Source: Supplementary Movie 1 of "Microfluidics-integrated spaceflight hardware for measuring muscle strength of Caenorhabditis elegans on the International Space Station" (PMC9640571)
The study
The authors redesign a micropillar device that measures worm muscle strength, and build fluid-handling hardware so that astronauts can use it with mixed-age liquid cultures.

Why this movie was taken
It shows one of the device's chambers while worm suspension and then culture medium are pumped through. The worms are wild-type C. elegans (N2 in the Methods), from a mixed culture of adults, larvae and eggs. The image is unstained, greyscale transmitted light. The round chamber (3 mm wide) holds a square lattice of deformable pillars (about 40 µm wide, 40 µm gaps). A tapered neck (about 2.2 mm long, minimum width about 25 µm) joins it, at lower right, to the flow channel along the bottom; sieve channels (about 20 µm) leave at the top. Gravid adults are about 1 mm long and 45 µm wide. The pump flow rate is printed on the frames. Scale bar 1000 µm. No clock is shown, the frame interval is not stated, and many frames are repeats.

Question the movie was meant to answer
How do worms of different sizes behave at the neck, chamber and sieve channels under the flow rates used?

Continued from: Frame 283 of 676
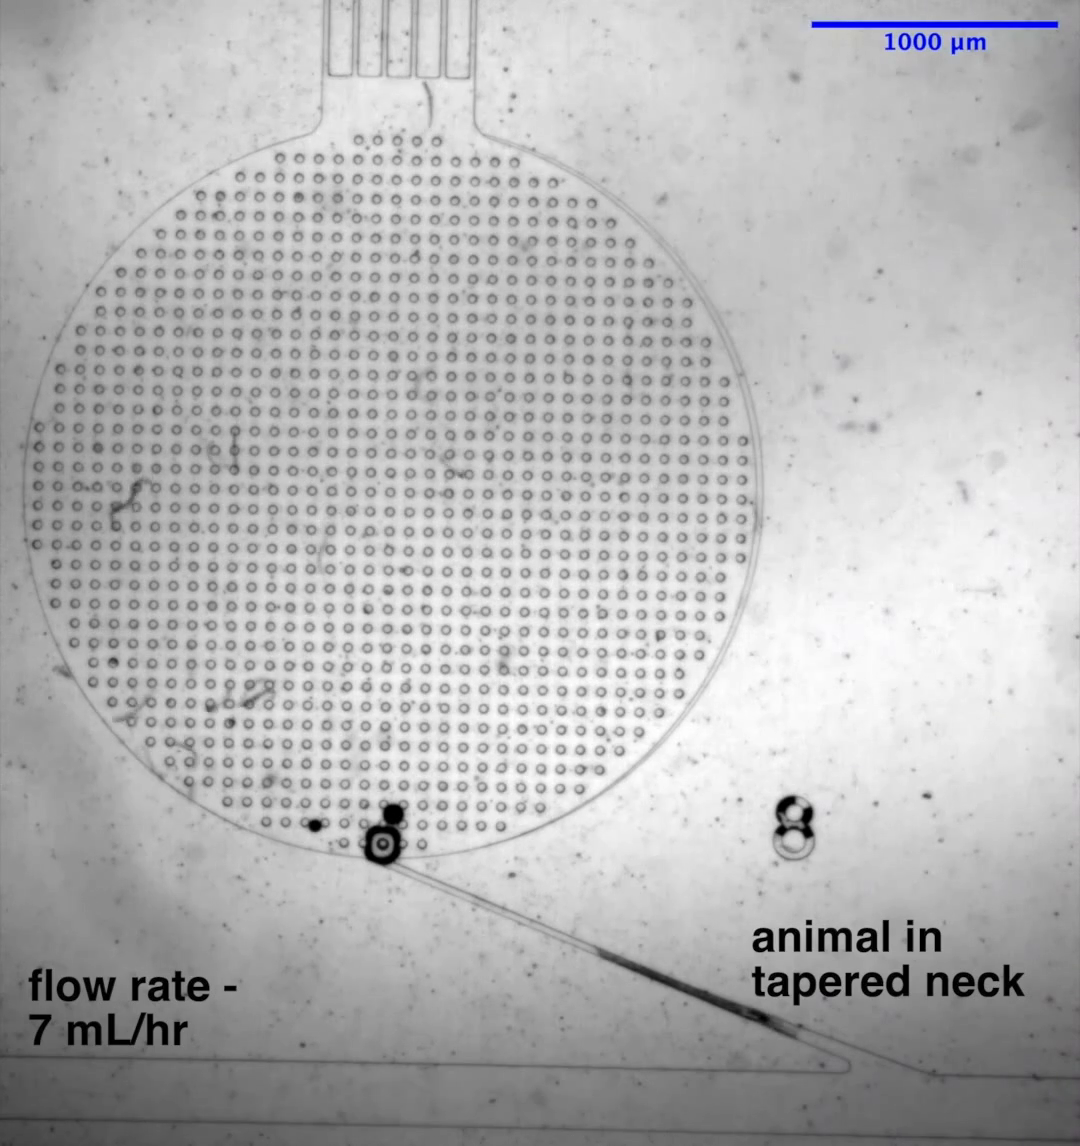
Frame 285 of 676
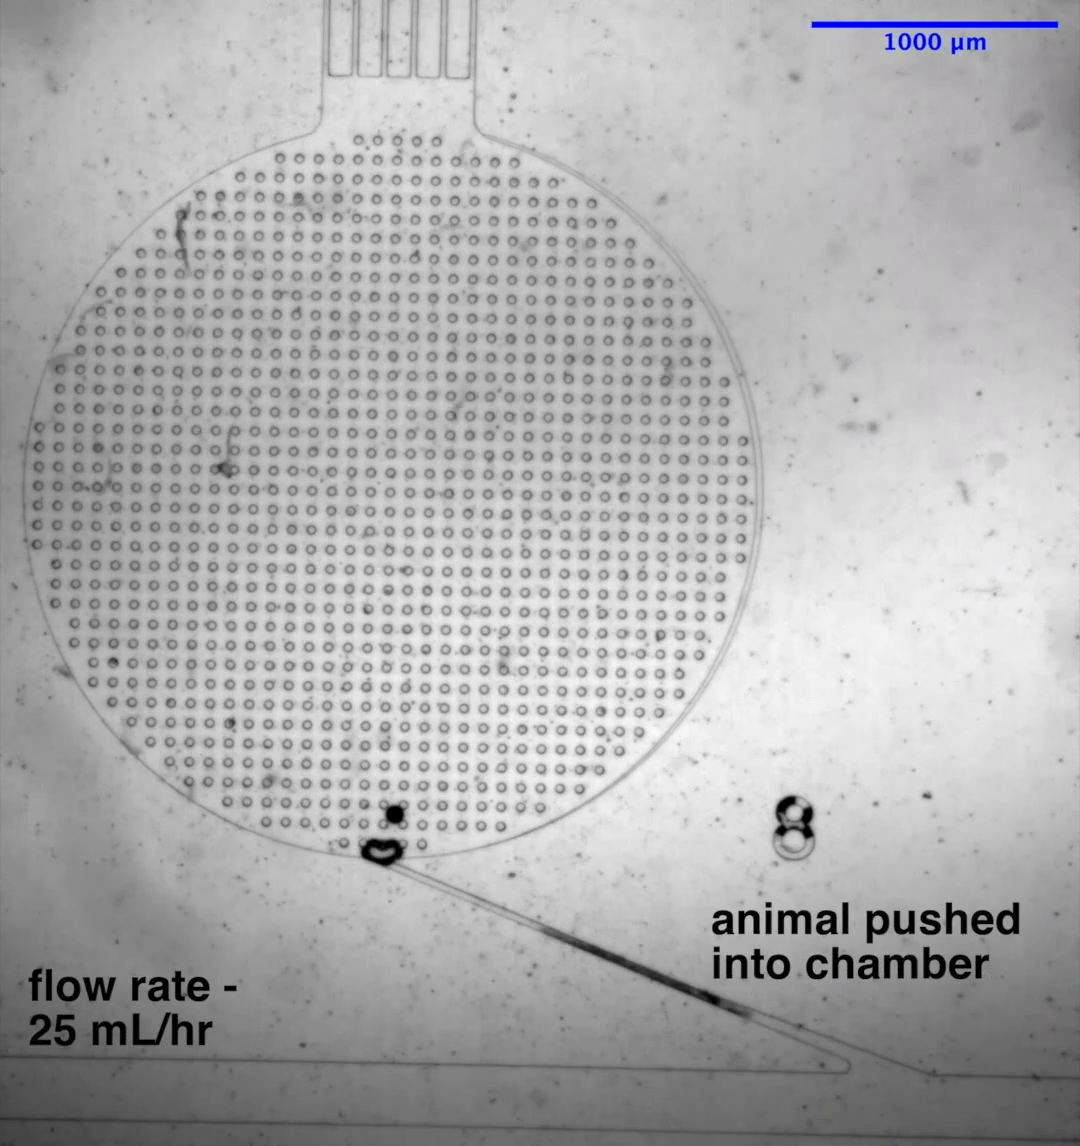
The stalled adult lies deeper in the neck as the caption changes from 7 to 25 mL/hr. Its whole body, both ends and the dark rear patch, sits roughly 0.2 mm further in, still straight and about 0.95 mm long. Some extra push has probably overcome wall friction, squeezing the soft, fluid-filled body further into the taper; crawling could help. Despite the caption, it has not reached the chamber.

The adult and the small worms change position all at once between neighbouring images, so the recording probably skips time here, and neither the speed nor the cause of the advance can be judged. The chamber and flow channel are no wider than at 7 mL/hr, so their elastic walls give no sign that pressure has yet risen. The bubble at the inner mouth is smaller and flattened, but it was already shrinking slowly and may have partly dissolved.

The worm before the sieves is gone, probably washed out, and those near the lower chamber edge have left their places. About a dozen small worms remain, now mostly in the half of the chamber nearer the sieves, so flow probably carried some across during the gap while clearance stayed incomplete.

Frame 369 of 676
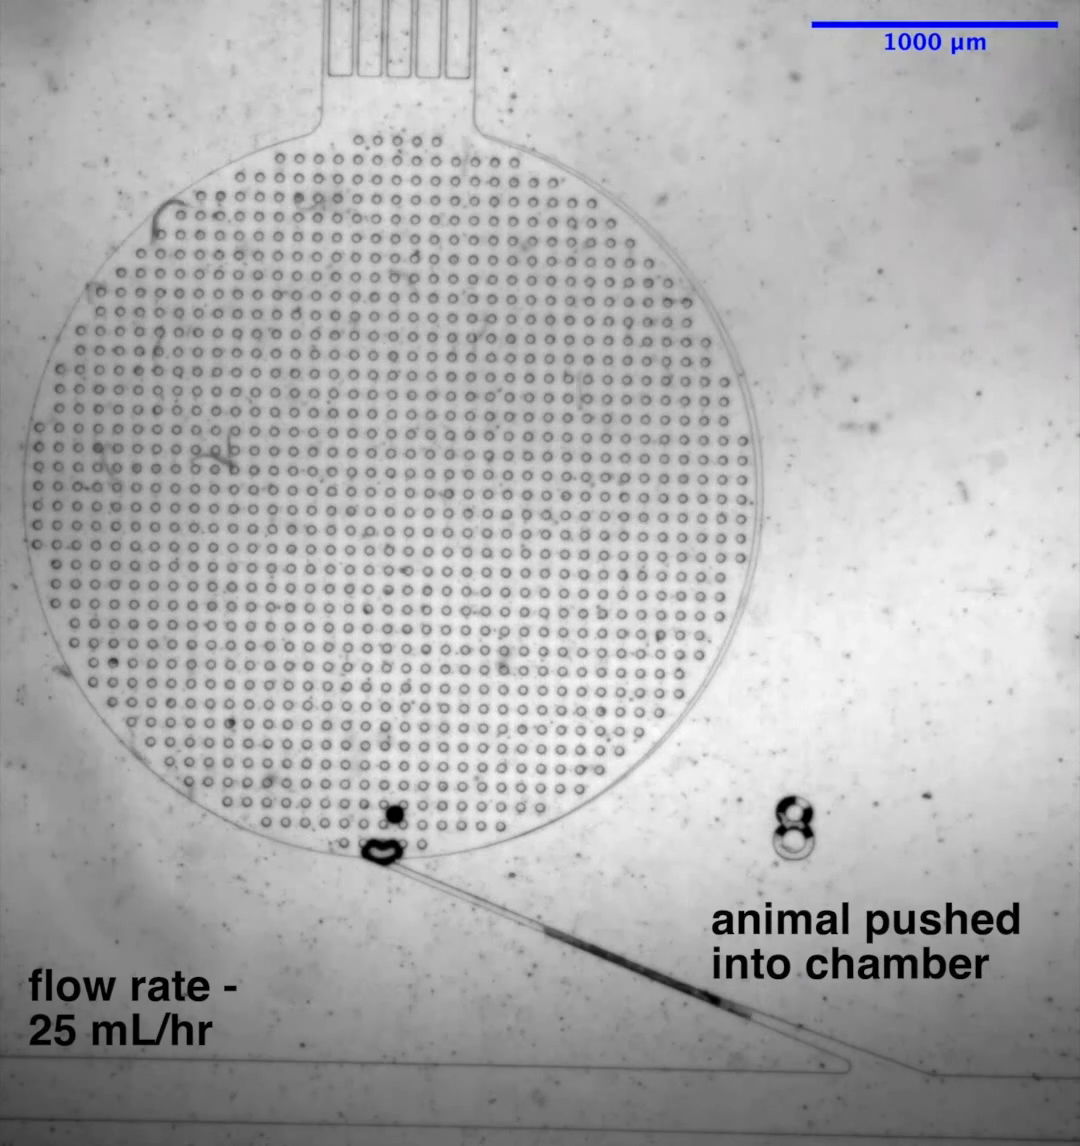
The adult is held at a new balance in the neck. Over this interval both its ends and the dark rear patch stay put, even though the caption reads 25 mL/hr. The narrower stretch probably grips its soft body with friction that matches the push. That push may still be small: the elastic chamber and flow channel stay as narrow as they were at 7 mL/hr, and the bubble at the inner mouth keeps its size and shape. Pressure therefore seems low and steady, perhaps because soft tubing and walls delay it after the pump setting changes.

Small worms aren't being flushed out. About a dozen remain, and on average they drift neither toward nor away from the sieves. The one at the pillar edge nearer the sieves goes from straight to coiled, then stretches along the chamber wall and hooks again, staying within about 0.2 mm. The mid-lattice worm changes early to a forked outline, perhaps folded or overlapping another worm, then barely moves. The plug, now wedged more tightly, probably leaves little chamber flow, so muscle activity dominates their movement.

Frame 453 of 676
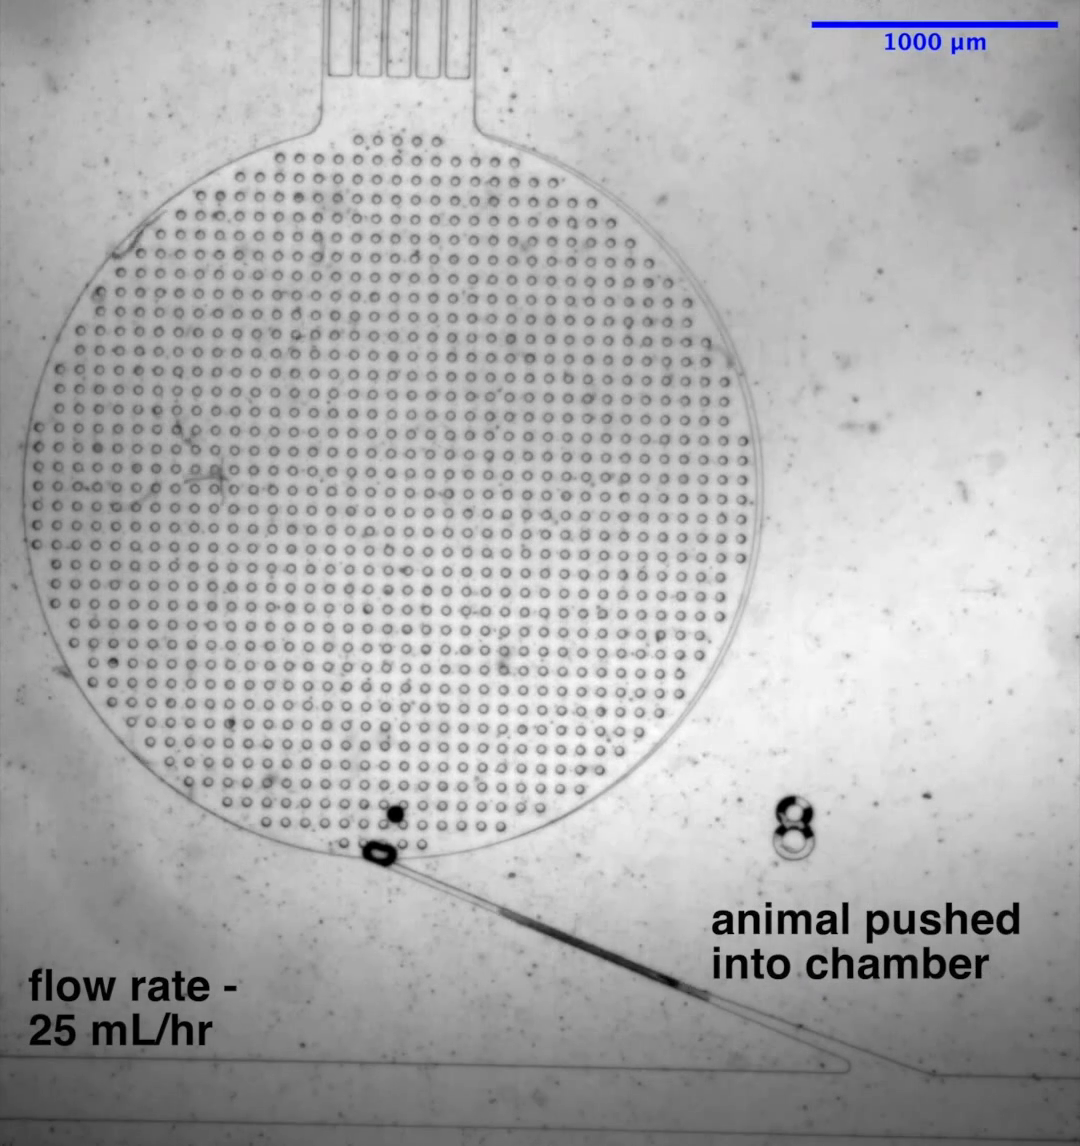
The adult breaks free of its balance and slides inward as pressure finally builds in the device, while the caption still reads 25 mL/hr. For most of the interval it stays wedged and the device keeps its earlier size. Late on, the bubble at the inner mouth begins to shrink slightly, then the worm starts to creep and speeds up, ending about 0.2 mm deeper. As it goes, the chamber and then the flow channel bulge by a fraction of a micrometre. Because the channel upstream of the worm swells too, the pump's pressure is probably rising, rather than the worm merely pushing fluid ahead of it. Rising pressure overcoming wall friction is therefore the best explanation; gradual fluid redistribution in the squeezed body, or crawling, could still help.

Both ends and the dark rear patch shift together, so the whole body slides without obvious shortening. About 0.5 mm of neck remains, so it is still not in the chamber.

The small worm by the sieve-side pillar edge moves about 0.15 mm along the wall away from the sieves, bending and straightening, so its own muscles probably still outweigh washout flow. The forked mid-lattice worm mostly bends in place.

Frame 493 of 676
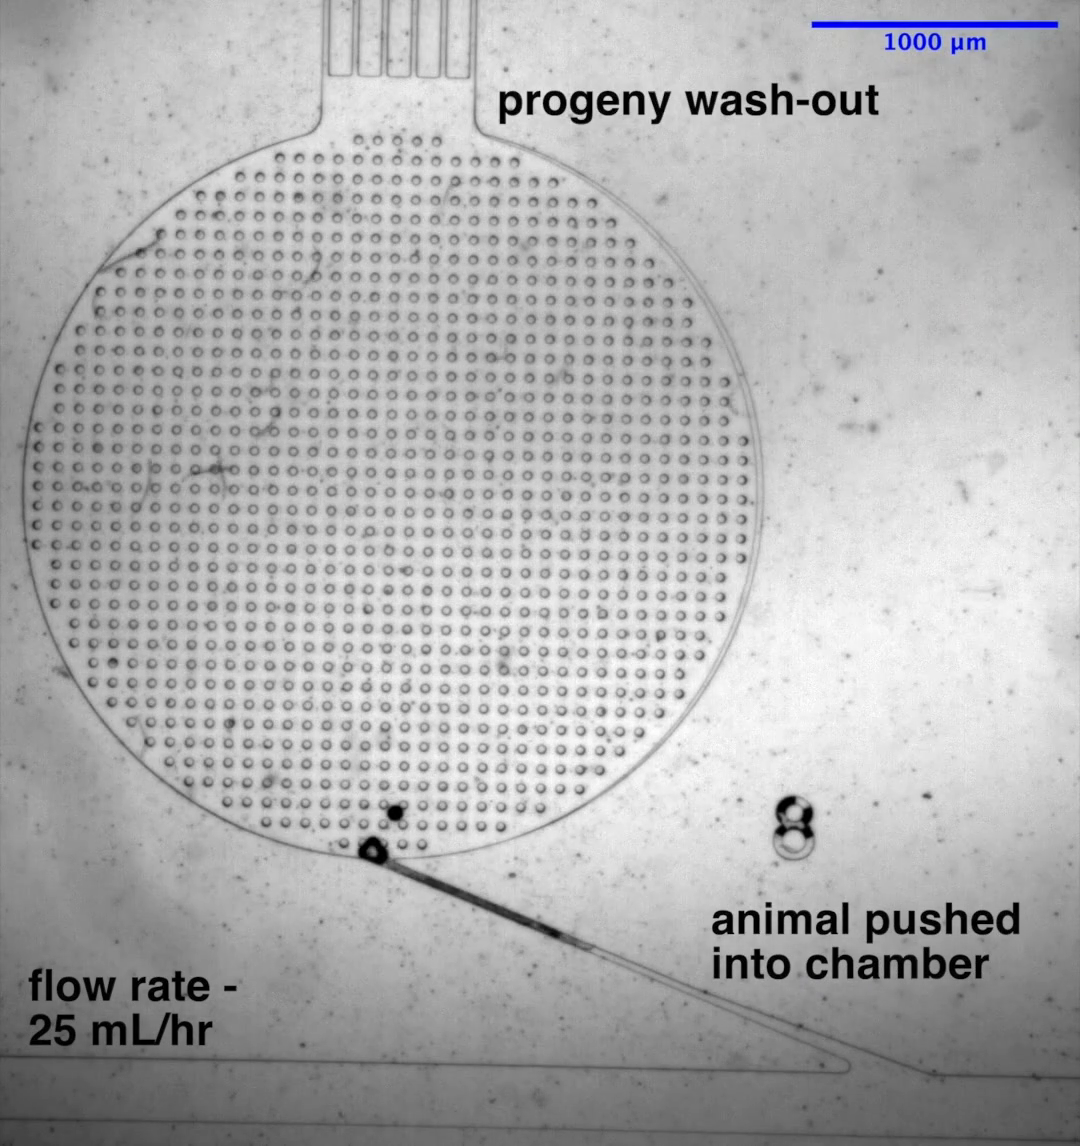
The adult has overcome the friction that stalled it and now slides down the rest of the neck at a captioned 25 mL/hr. It advances without slipping back and fastest near the end, covering about 0.5 mm until its leading end meets the bubble at the inner mouth. The dark rear patch moves just as far and the body stays about 0.9 mm long, so it is probably pushed through as an intact, squeezed cylinder. The chamber and flow channel keep bulging throughout, the channel by about 1 µm, so pressure is probably still rising and could explain the acceleration; lower friction once moving, or crawling, could add to it. The bubble rounds up and shifts slightly as the tip arrives, probably displaced by it. Nearly the whole worm still lies in the neck, so loading is unfinished.

Several slender, larva-sized worms are visible among the pillars, most keeping their places apart from bending. None is seen leaving through the sieves, despite the wash-out caption. The worm at the sieve-side wall coils and straightens repeatedly, holding its place.

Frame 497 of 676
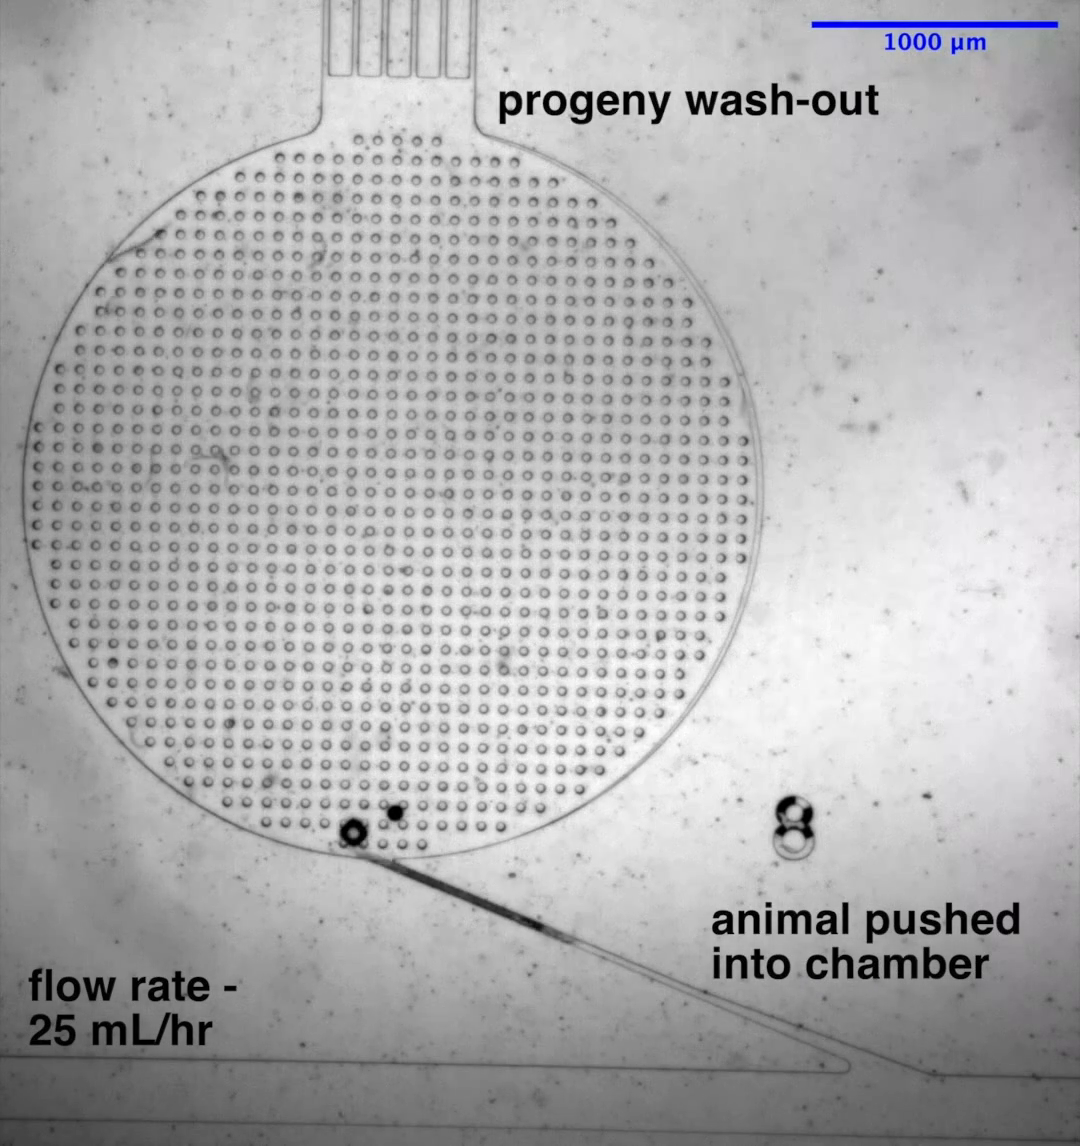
The adult's leading end is now emerging into the chamber at 25 mL/hr, the first part of it to get through the neck. The whole body slides about 0.1 mm further: the dark rear patch and the trailing end advance by similar amounts, so pressure is probably still pushing it as one squeezed cylinder, with crawling a possible help. A thin, paler tip now extends roughly 0.1 mm past the inner mouth, and its narrowness fits the tapered end of a worm, though I can't say whether it is head or tail. As it comes out, the bubble shifts about 0.1 mm into the pillars and becomes round, which supports displacement by the worm or the fluid around it.

Most of the body is still held straight in the neck, so it can't yet bend against pillars. The sieve-side worm stays near the wall and the mid-lattice worm shifts only slightly. Some fainter slender worms are no longer distinct, but none is seen leaving.

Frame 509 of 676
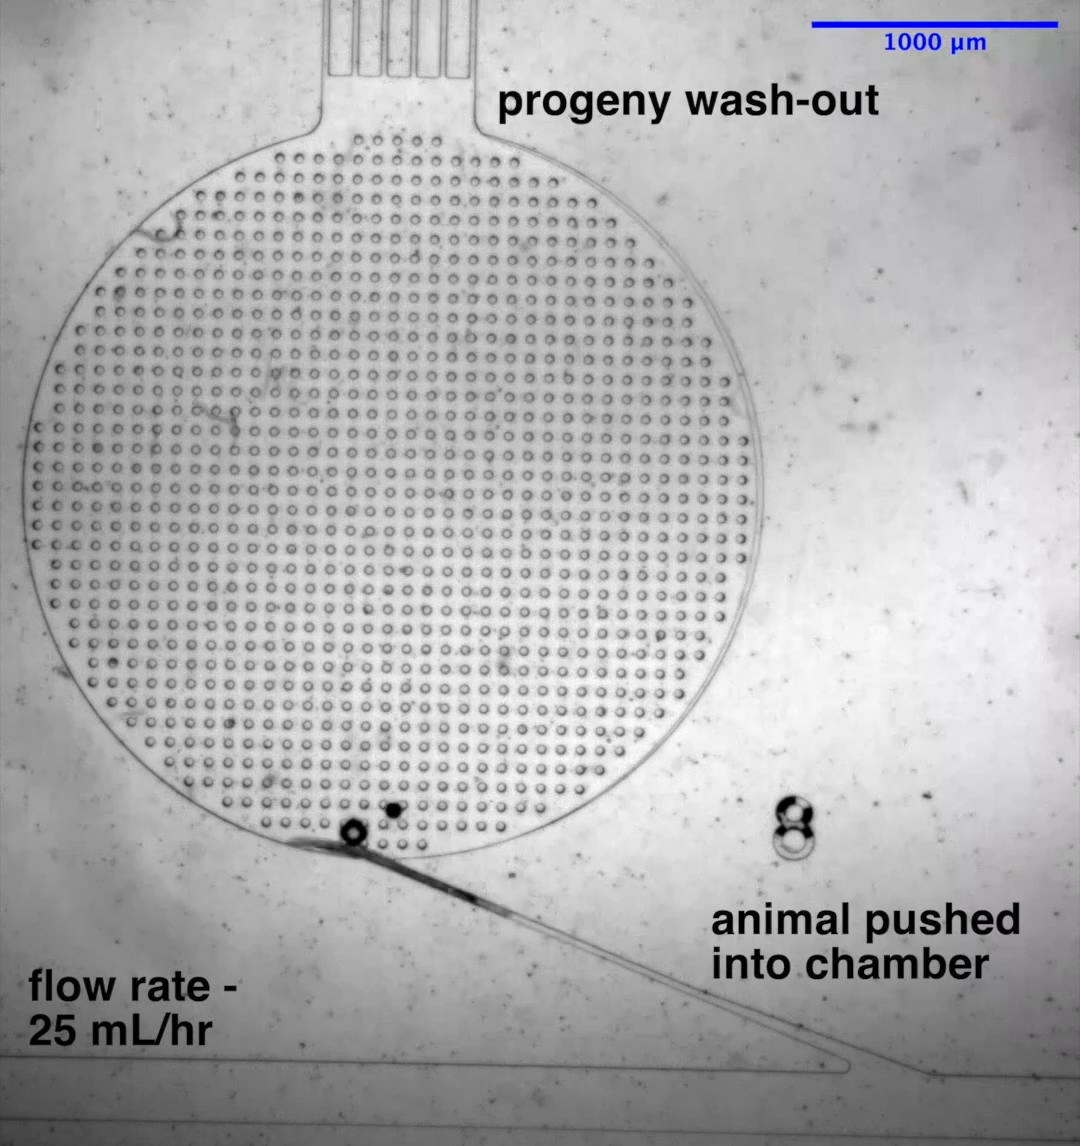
The adult is now pushing its leading third into the chamber at 25 mL/hr, turning from a straight squeezed cylinder back into a flexible worm. It slides roughly 0.3 mm inward, most of it late in the interval. The dark rear patch and trailing end advance about as far, so the body still moves as one piece, probably driven mainly by pressure behind it.

Once past the neck, the front part angles away and lies in the gap between chamber wall and pillars, with a broader, split-looking outline. It may be regaining width as wall compression is released, but bending or another worm overlapping it could look similar. The turn could be passive guidance by the wall or active bending. The bubble stays in place as the worm slips past, so it is not blocking entry.

The mid-lattice worm shifts about 0.15 mm toward the sieves, while the wall worm hooks into the pillar edge and stays. Neither is washed out.

